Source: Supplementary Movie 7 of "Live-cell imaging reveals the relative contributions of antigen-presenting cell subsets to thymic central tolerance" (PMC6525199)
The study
The authors use two-photon microscopy of live mouse thymic slices to watch thymocytes meet self-antigen on antigen-presenting cells in the medulla, while reading T-cell receptor signalling through intracellular calcium.

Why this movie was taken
It is one of the close-up examples used to relate the calcium and movement of individual thymocytes to nearby labelled cells. OT-II CD4 single-positive thymocytes (receptor specific for ovalbumin peptide on MHC-II) were placed on a RIP-mOVA slice, which expresses membrane-bound ovalbumin as a model tissue antigen. Thymocytes carry the calcium dye Indo1 and are pseudocoloured by its emission ratio, white for high and purple for low calcium. Dendritic cells carry a CD11c-EYFP reporter, shown in yellow; other antigen-presenting cells are unlabelled. Coloured lines are thymocyte paths, coded for time by the on-screen bar. Single panel, maximum projection through 40 µm, one frame every 15 s for about 15 min. Scale bar 5 µm.

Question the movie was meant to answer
How do the calcium level, movement and position of these thymocytes behave over time, in relation to one another and to labelled dendritic cells?

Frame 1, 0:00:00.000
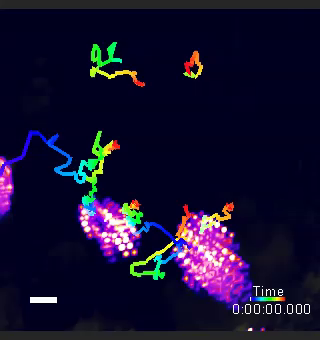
These are OT-II CD4 single-positive thymocytes, being tested for self-reactivity in the thymic medulla. Such cells normally crawl through the medulla, scanning peptide-MHC-II on dendritic cells, medullary epithelial cells and B cells. The RIP-mOVA slice supplies ovalbumin as a tissue self-antigen, made by medullary epithelium and, from other work, also passed to dendritic cells. Receptor engagement releases calcium from the ER and opens store-operated channels; the sustained rise tends to arrest the cell, prolonging contact with the presenting cell. Strong signalling can lead to deletion or regulatory T cell fate. Indo1 reports that calcium, so the movie can ask whether signalling coincides with slowing, and beside which cells.

At the start, thymocytes occupy two sites near the centre and one at the left edge. Their Indo1 ratio is mixed, with high-ratio spots scattered through lower values; this speckle is probably partly pixel noise, so I would not call any cell fully signalling yet. The larger patch, over 15 µm long, probably holds more than one thymocyte overlapping in projection. No clear CD11c-EYFP cell touches them, but unlabelled presenting cells could. The paths, already drawn for the whole recording, mix straighter runs with tight coils, suggesting that migration will alternate with local confinement.

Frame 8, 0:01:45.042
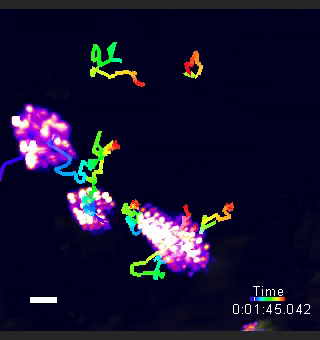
Calcium has risen in at least one site here, consistent with TCR engagement, but the thymocytes have not simply stopped. The patch on the right, mostly low to intermediate at first, is dominated by high Indo1 ratios from about 1:00 onward. It keeps drifting toward its neighbour, roughly 7 µm overall, so any signalling has not yet imposed full arrest. It still spans about 14 µm, and two paths leave this area in different directions, supporting the idea of overlapping cells.

The middle thymocyte moves only about 5 µm, then lingers, rounding up with persistent high-ratio spots. The left thymocyte crawls in from the edge and slows after about 1:15, as high-ratio patches become prominent; a calcium-linked pause is plausible, though those patches fluctuate.

None of these three has a clear CD11c-EYFP partner. If antigen is driving their calcium, an unlabelled medullary epithelial cell or B cell is a possible source, but the movie cannot identify it.

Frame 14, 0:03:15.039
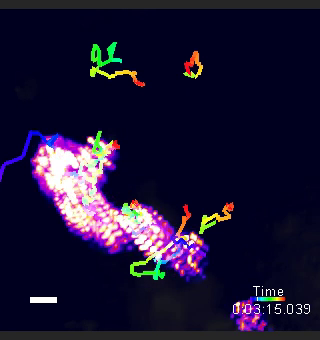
The left thymocyte ends its pause and moves in on its neighbours, so calcium and arrest look loosely coupled here. It shifts only about 2 µm until 2:45 with a mixed Indo1 ratio, then stretches toward the middle site. By 3:15 high ratios cover much of it, weakening my earlier idea of a calcium-linked pause, since the clearest rise accompanies renewed movement.

The middle site also lengthens and meets the right group from about 2:30, and by 3:15 the thymocytes form a continuous chain. Its rapid growth suggests a cell elongating to crawl, or another overlapping in depth. Maximum projection also favours the highest ratios, so overlap may exaggerate the rise. The right group stays nearly in place while its ratio dips, rises near 3:00 and partly falls, perhaps calcium oscillation.

Gathering could reflect a shared unlabelled presenting cell or common guidance cues; no clear CD11c-EYFP cell lies alongside. Another thymocyte enters from below with a mixed, lower ratio.

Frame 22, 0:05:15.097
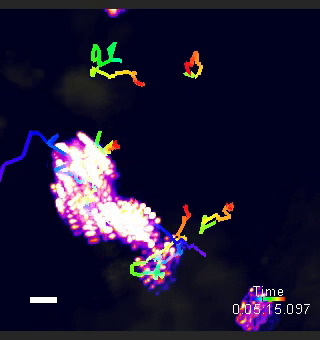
The gathered thymocytes now hold high calcium while staying confined, a better fit to TCR-driven arrest than the earlier, loosely coupled phase. In other thymic-slice work, calcium entry and stopping begin together within about 30 s, and stopping in turn prolongs contact (PMC3660248). High Indo1 ratios persist over most of the upper, middle and chain's-end cells for two minutes, fluctuating: the middle and end cells peak near 4:15, the upper cell at 5:00-5:15. The upper cell, which came from the left, advances only about 4 µm net, so the renewed movement I noted was probably a short repositioning.

The group compacts rather than disperses, as if its cells share a local antigen source or adhesive site. The right group resolves into two thymocytes, a bright one at the chain's end and a mostly low-ratio lower one, so close neighbours signal differently. The lower cell also barely moves, so slowness alone does not indicate signalling.

Dim signal, possibly CD11c-EYFP processes, appears below the group from 4:45 and above it by 5:00. Calcium was high before either, and neither makes clear contact. Another thymocyte is entering at the top.

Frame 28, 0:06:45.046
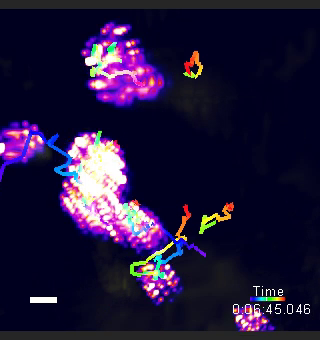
The gathered thymocytes begin to diverge in calcium while staying together. The upper cell keeps a high Indo1 ratio, with a brief dip near 6:00, and drifts only about 2 µm, consistent with sustained TCR signalling. The middle cell also dips at 6:00 and brightens again by 6:30. The chain's end cell, bright to 6:00 and again at 6:30, turns mixed at 6:45, yet does not leave. Falling store-operated calcium entry as engagement weakens is one explanation; if so, adhesion or crowding may hold that cell after its signal declines. The lower cell separates slightly, still mostly low.

Newcomers show a contrasting phase. One crawls in from above, and another appears briefly beside it around 6:00; they probably merge in projection by 6:15. The resulting patch then lingers with mostly low to intermediate ratios, so slowing precedes any strong calcium rise here. Another thymocyte enters from the left with a low ratio.

The possible CD11c-EYFP signal above the group fades by 5:45. The patch below it is strongest at 5:30-6:00, bordering the middle and lower cells, then thins. It arrived after the calcium rise, and the cell nearest it longest, the lower one, stays low, so it gives little support for a dendritic cell driving the signal.

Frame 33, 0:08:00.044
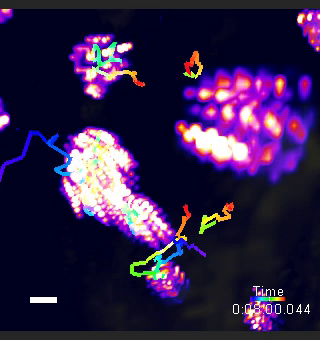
The gathered thymocytes renew their calcium signal together and pack more tightly at the same site. The upper cell's Indo1 ratio dips around 7:00 and 7:45 and recovers each time. The middle cell is bright again by 7:15-7:30 and starts to draw up against the upper cell. The chain's end cell, whose decline I read as possible loss of engagement, climbs back gradually, so that by 8:00 high ratios cover much of all three. Repeated ER release and store-operated entry under continuing TCR stimulation could explain these fluctuations, although overlap still blurs cell boundaries. The separate lower cell stays low in ratio, barely moving.

Other thymocytes are probably still scanning. The left one approaches the group until 7:15, then retreats and has almost left by 8:00. At the top, two cells separate, confirming the overlap; one lingers at a low to intermediate ratio while the other moves off.

The huge patch appearing at 7:45 is probably one or more thymocytes nearer the viewer, enlarged by perspective, not a growing cell; its link to the departing cell is uncertain. No clear CD11c-EYFP partner appears.

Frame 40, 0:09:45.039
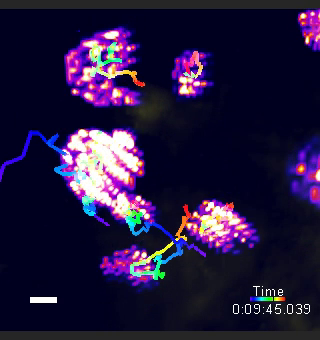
The gathered thymocytes sustain their calcium signal at a site they have barely left, as expected if TCR engagement persists. By 8:45 the middle cell has drawn up about 5 µm and overlaps the upper one, so the core of the group tightens. High Indo1 ratios dip briefly around 8:30, cover most of the group at 9:00, and are densest in its upper part at 9:30. The chain's end cell draws in by 9:45 and looks less saturated.

The lower cell, long slow at a low ratio, instead crawls away about 7 µm, so its pause ended without a sustained rise.

At the top, another thymocyte merges with the lingering cell from 8:15. Their patch briefly touches the group at 9:00-9:15, then separates at a mostly low to intermediate ratio: contact without lasting capture. Two more thymocytes appear abruptly at 9:45, probably from another depth, while the large foreground patch leaves.

A dim, diffuse signal, possibly a CD11c-EYFP process, lies beside the top patch and off the group's flank from about 9:00. The group's calcium rose long before, and contact remains unclear.

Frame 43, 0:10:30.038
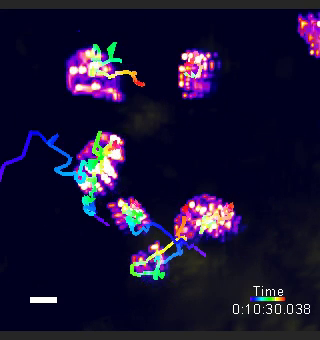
The confined group is loosening into separate thymocytes, and its calcium signal is starting to weaken. The chain's end cell pulls clear of its neighbours by 10:15, then turns mixed by 10:30. The patch containing the upper and middle cells narrows from about 15 to 9 µm, as expected if cells retract or one leaves the overlap. High Indo1 ratios still cover much of it, so some TCR signalling probably continues; earlier dips recovered, so this is not yet disengagement. Neither part travels far, so confinement outlasts the chain itself.

Below, two thymocytes meet briefly. The right one, with high ratios, extends toward the lower cell at 10:00; they touch or overlap at 10:15 and separate by 10:30, while the lower cell reverses course toward it, still mixed. This looks like chance contact during scanning.

The top patch also shrinks after 10:00, probably as one thymocyte leaves. The faint possible CD11c-EYFP process persists without clear contact, so a dendritic partner remains unsupported.

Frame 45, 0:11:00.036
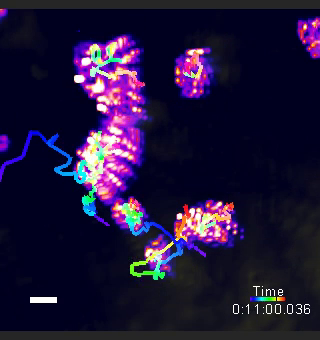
The confined group is being joined by another wave of thymocytes, while its original members keep signalling at a reduced level. By 10:45 a broad patch with mostly low to intermediate Indo1 ratios lies over the group's flank, and by 11:00 it links the group to the top patch in a column about 30 µm long. That is too fast for crawling alone, so these cells probably came from another depth and partly overlap in projection. Ratios on the group's original side stay above those of the newcomers but have not returned to their level before 10:30, so the weakening persists. Proximity has not visibly raised calcium throughout the newcomers, perhaps because they lack antigen engagement.

The column, the chain's end cell and the pair below now curve around an unlabelled space more than 10 µm across, open on one side. Such a gap could hold an unlabelled presenting cell, though nothing here reveals one.

The end cell extends back to the group at 10:45, its near end bright, then retracts and turns mixed by 11:00: a brief calcium pulse, or overlap. The lower cell moves about 2 µm toward its right neighbour, which stays put. The dim possible CD11c-EYFP process borders the newcomers, but contact remains unresolved.

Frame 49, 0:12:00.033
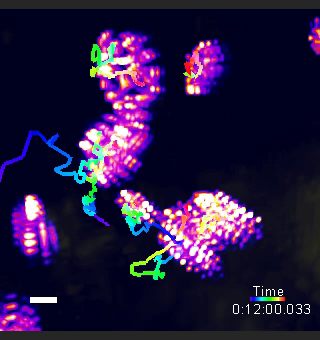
A second group of thymocytes forms below the first, with a broad calcium rise that suggests TCR engagement there too. The right neighbour's high Indo1 ratios spread over most of it by 11:15, just as the lower cell reaches it, then persist with little displacement, consistent with signalling-linked arrest. The lower side starts mixed and gains high-ratio spots by 12:00. It widens too abruptly at 11:15 for one crawling cell, so another thymocyte probably overlaps in depth. This renewed, lasting meeting weakens my reading of their earlier touch as chance contact; a shared antigen source is possible.

The two groups now lie on opposite sides of the same unlabelled space, with the chain's end cell between them. That cell stretches to the original group at 11:30, retracts, and touches the new one by 12:00, with more high-ratio spots. The original group keeps its higher-ratio flank while its link to the newcomers narrows. Another thymocyte crawls in from the left and slows, mostly low in ratio.

The dim possible CD11c-EYFP process beside the newcomers is no longer distinguishable by 11:45, and the enclosed space shows almost none, so a labelled dendritic cell at its centre is unlikely. One presenting cell touched from several sides would explain the arrangement, but remains a guess.

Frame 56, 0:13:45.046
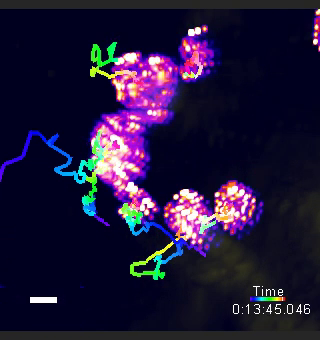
The two groups join into a nearly continuous arc around the unlabelled space, as if arranged around something they share. At 13:15-13:30 the chain's end cell bridges them, touching the second group from about 13:00 and still linked to the original one at 13:45. The arc encloses about three-quarters of a gap roughly 11 µm across, with no clear CD11c-EYFP cell inside. An unlabelled presenting cell, such as a medullary epithelial cell, is a plausible but unseen occupant.

The second group resolves into two thymocytes by 12:30. Neither disperses, but their calcium falls out of step: the right cell's high Indo1-ratio area shrinks by about half up to 13:15, while its left neighbour, mixed until about 13:00, rounds up as high ratios return by 13:45. Engagement may weaken and renew separately within one pause.

The original group recovers most of its earlier signal around 12:15-12:45, then fluctuates in place; its link to the low-ratio top patch nearly breaks and re-forms. The thymocyte I described as slowing at the left moves down and leaves by 13:15, so its pause was brief.

Diffuse signal, possibly CD11c-EYFP, strengthens below the second group from 13:30, outside the arc. It follows the calcium rise, and contact remains unresolved.

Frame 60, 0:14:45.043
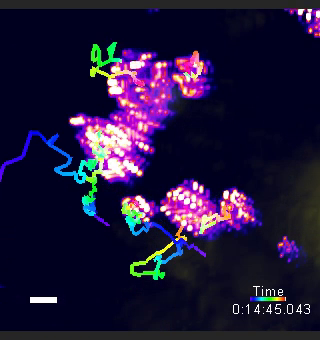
The original group's thymocytes end the movie still signalling at the site they have held for about ten minutes, the strongest case here for persistent TCR engagement with arrest. High Indo1 ratios become densest again at 14:15 and remain widespread at 14:45, when one edge extends a short, bright protrusion without the group leaving. The top patch stays mostly low to intermediate despite its link to the group, so touching a signalling neighbour is not enough to raise calcium.

The cells keep their curved arrangement around the unlabelled space, although the end cell drops its links. It detaches by 14:00, rounds up and turns mixed, then regains high-ratio spots by 14:45 without travelling. In the second group, the two cells touch again; the left stays bright to about 14:15 and then declines, while the right remains mostly low to intermediate. Both stay put, so confinement outlasts individual calcium peaks. A thymocyte entering from the right is small and low-ratio by 14:45, probably leaving the imaged depth.

Dim possible CD11c-EYFP signal shifts outside the arc without resolved contact, and the enclosed space stays almost free of it. An unlabelled presenting cell there would fit cells held on several sides, but it is unproven.

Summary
OT-II thymocytes crawl through the medulla testing their receptors on peptide-MHC-II. In other work, engagement raises calcium and stops thymocytes together, and stopping prolongs contact with the presenting cell (PMC3660248). Here, thymocytes began at separate sites with mixed Indo1 ratios (0:00). High ratios dominated the right group from about 1:00 while it still drifted, and the left cell gained calcium as it moved in. By 3:15 they formed a chain, and by 5:15 three cells in it were bright and nearly stationary. That site stayed occupied to 14:45, with dips and a longer weakening from 10:30 to about 12:00. A lower cell lingered at a low ratio, crawled away by 9:45, then joined a second group where calcium rose at 11:15. Newcomers lay against the first group from 10:45 but stayed mostly low to intermediate. From about 11:00 the cells curved around an unlabelled space, forming a nearly continuous arc at 13:15-13:30.

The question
The movie answers this in large part. High calcium and confinement coincided over minutes in the first group (5:15, 9:45, 14:45), and less steadily in the second (11:15-14:45). The coupling was loose: signalling cells moved before 3:15, the lower cell was slow at a low ratio (5:15-8:45), and confinement outlasted calcium dips. In position, the cells aggregated as an open ring around a gap more than 10 µm across, with no CD11c-EYFP cell inside it. Dim signal came and went outside (4:45-7:00, 9:00-11:30, 13:30-14:45), appearing after calcium had risen and without clear, lasting contact. The aggregate therefore signalled without a visible presenting cell; an unlabelled one in the gap, such as a medullary epithelial cell, is possible. Companion recordings of OT-I cells show higher ratios on ovalbumin slices than on slices without it, but this movie has no matched OT-II control, so ovalbumin dependence is not shown here.

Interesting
First, thymocytes gathered around an empty-looking space. They could be touching one unlabelled presenting cell from several sides, following chemokine, or adhering to each other around a gap. I am confident of the arc, not of what fills it; projection may exaggerate its closure. Labelling medullary epithelial cells and B cells, with three-dimensional views, and repeating on slices without ovalbumin would test this.

Second, the chain's end cell stayed nearly in place while its calcium repeatedly rose and fell (9:45-14:45), sometimes as it touched a neighbour. Adhesion might hold cells between TCR pulses, or one contact might signal intermittently. I am moderately confident of the pattern, given overlap. Blocking MHC-II or LFA-1 during imaging, with single-plane ratios, would separate these.

Third, the lower cell paused for minutes at a low ratio, left, then returned to a calcium-rich meeting; its continuous drawn path supports it being one cell. Weak engagement, crowding or antigen-independent adhesion could explain the pause. I am fairly sure of the sequence. Sparse labelling and tracking, with and without ovalbumin, would help.

